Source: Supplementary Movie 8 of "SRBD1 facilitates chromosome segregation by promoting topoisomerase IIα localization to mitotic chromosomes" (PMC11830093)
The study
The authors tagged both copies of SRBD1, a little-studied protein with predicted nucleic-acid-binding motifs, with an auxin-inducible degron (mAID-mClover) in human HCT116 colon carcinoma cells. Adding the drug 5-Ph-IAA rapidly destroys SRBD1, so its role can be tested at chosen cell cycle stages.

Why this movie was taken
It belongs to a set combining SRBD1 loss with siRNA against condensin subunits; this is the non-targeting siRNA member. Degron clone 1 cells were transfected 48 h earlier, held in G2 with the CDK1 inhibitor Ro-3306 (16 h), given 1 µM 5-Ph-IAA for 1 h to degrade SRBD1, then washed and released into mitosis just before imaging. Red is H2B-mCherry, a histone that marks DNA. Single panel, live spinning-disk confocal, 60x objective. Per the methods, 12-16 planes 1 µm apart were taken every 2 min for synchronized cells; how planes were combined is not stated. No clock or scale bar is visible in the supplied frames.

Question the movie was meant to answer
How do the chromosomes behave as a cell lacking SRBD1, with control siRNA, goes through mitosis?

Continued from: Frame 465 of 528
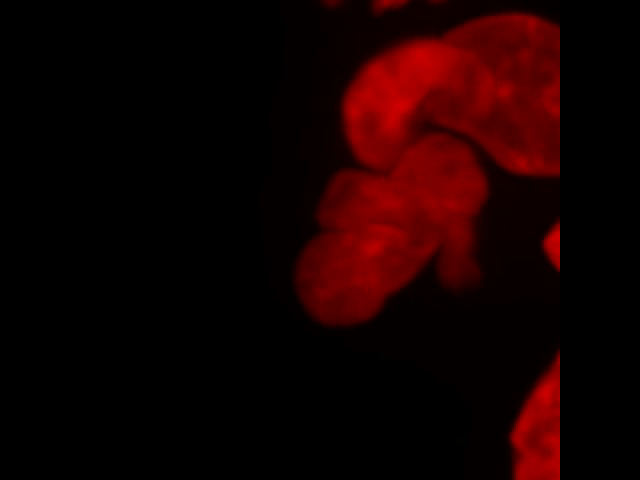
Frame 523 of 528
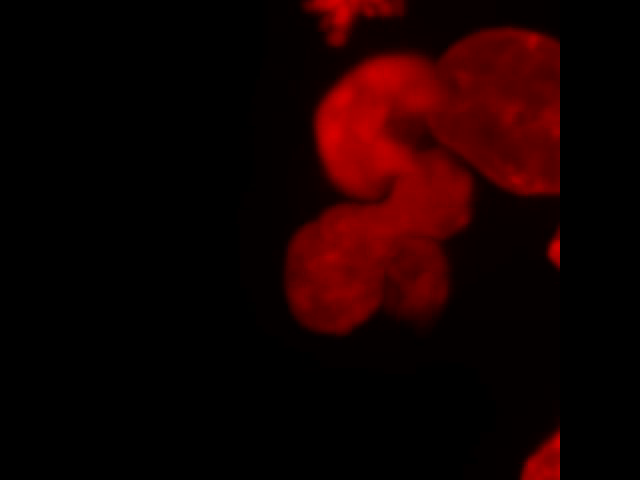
The central cell ends the movie in interphase-like form with a misshapen, multilobed nucleus, its chromatin still not cleanly divided. Over about 20 min, the prong thins to a fine thread tipped by a bulb. No chromatin is seen attached beyond the bulb, so tension is a guess. In an SRBD1-depleted cell with labelled tubulin (Supplementary Movie 6), small chromatin bodies are left at the end of a thin, microtubule-lined strand after most chromatin is drawn into one daughter, so this thread may likewise be chromatin caught near a closing furrow. Ordinary nuclear lobulation could look similar. A rounded lobe then swells out beside the thread and the bulb draws back toward it, until they overlap as one dim body beside the oval.

The oval rounds up, but its border with the other lobe fades into a broad, continuous band. That weakens my case for two daughter nuclei; one lobed nucleus or a bridged pair fits better, although overlap could hide a gap. With condensin not targeted, chromosomes folded and aligned without SRBD1, yet probably stayed entangled as the envelope re-formed. Cytokinesis remains unknown.

A dark gap opens between the bright crescent and the interphase oval, confirming two nuclei. Condensed rods at the field edge may belong to the earlier mitotic neighbour or to another mitotic cell.

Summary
Mitosis depends on folding each chromatid, untangling sister DNAs, aligning chromosomes on a spindle and then separating the sisters. After Ro-3306 washout, CDK1 should restart this program. Times assume the 2-min interval, about six movie frames per image.

The central cell began as an intact G2-like nucleus (frame 1), condensed its chromosomes, and probably broke down its envelope about 20 min later (frame 63). Its chromosomes shortened and individualized, but stayed in lobes around chromatin-free pockets until about 40 min after breakdown (frames 105-183). They gathered into a band by nearly 50 min (frame 207) and held a ragged plate to roughly 70 min (frame 273). Anaphase then probably began, at about 72 min: the plate widened abruptly along the spindle axis, with strands crossing a hole. The widening stalled, and the chromatin drew into a bright ring (frame 321). This softened and dimmed as one mass by about 98 min (frame 357). Two lobes were drawn out around 108 min, joined by a broad band (frame 387), then came back together. By about 154 min the chromatin was interphase-like and multilobed, without clean division (frame 523).

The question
The movie answers the question well for one cell. With SRBD1 presumably degraded and condensin not targeted, chromosomes condensed, shortened, aligned and started anaphase, but did not separate. Frames 27-111 show compaction, 129-273 alignment, 273-321 the stalled anaphase, 321-387 exit and stretching as a bridged mass, and 435-523 the misshapen chromatin that followed.

The SRBD1-proficient cell with the same siRNA (Supplementary Movie 7) takes about as long to align and to begin anaphase, then splits into two clean sets within about 10 min. Alignment here was therefore not visibly slowed by SRBD1 loss; the clear difference starts at anaphase. Another depleted cell (Supplementary Movie 3) shows the same stalled ring. As the siRNA baseline, this cell also contrasts with the depleted cell given CAP-D3 siRNA (Supplementary Movie 11), whose chromosomes do separate, which suggests that condensin II activity contributes to the failure.

Entangled sister DNA is the likeliest cause, but individual sisters, cohesin and DNA links were not labelled, and overlap in depth could hide a gap. These are single representative cells, and mClover loss is not shown.

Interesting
First, the cell left mitosis on schedule although segregation had failed: chromatin relaxed and formed smooth lobes (frames 357-523). Anaphase onset near the control time argues for a satisfied checkpoint rather than slippage, as reported for topoisomerase II-depleted fly cells (PMC2525683). Confidence is moderate to high for the timing and moderate for the cause. Cyclin B1, securin and lamin reporters would test it.

Second, the opening plate stalled as a ring crossed by strands (frames 278-321). Centromeres may have been pulled poleward while arms stayed joined, or uncut cohesin may have held whole sisters. Confidence is high for the stall, moderate for the cause. Labelled centromeres, a separase sensor and PICH staining would separate these.

Third, a chromatin prong thinned to a bulb-tipped thread and then drew back toward a lobe (frames 435-523). Supplementary Movie 6 shows small chromatin bodies on a microtubule-lined strand after failed anaphase, so this may be chromatin caught near a furrow; nuclear lobulation is the alternative. Confidence is low. Tubulin, lamin and membrane markers would show whether cytokinesis failed.

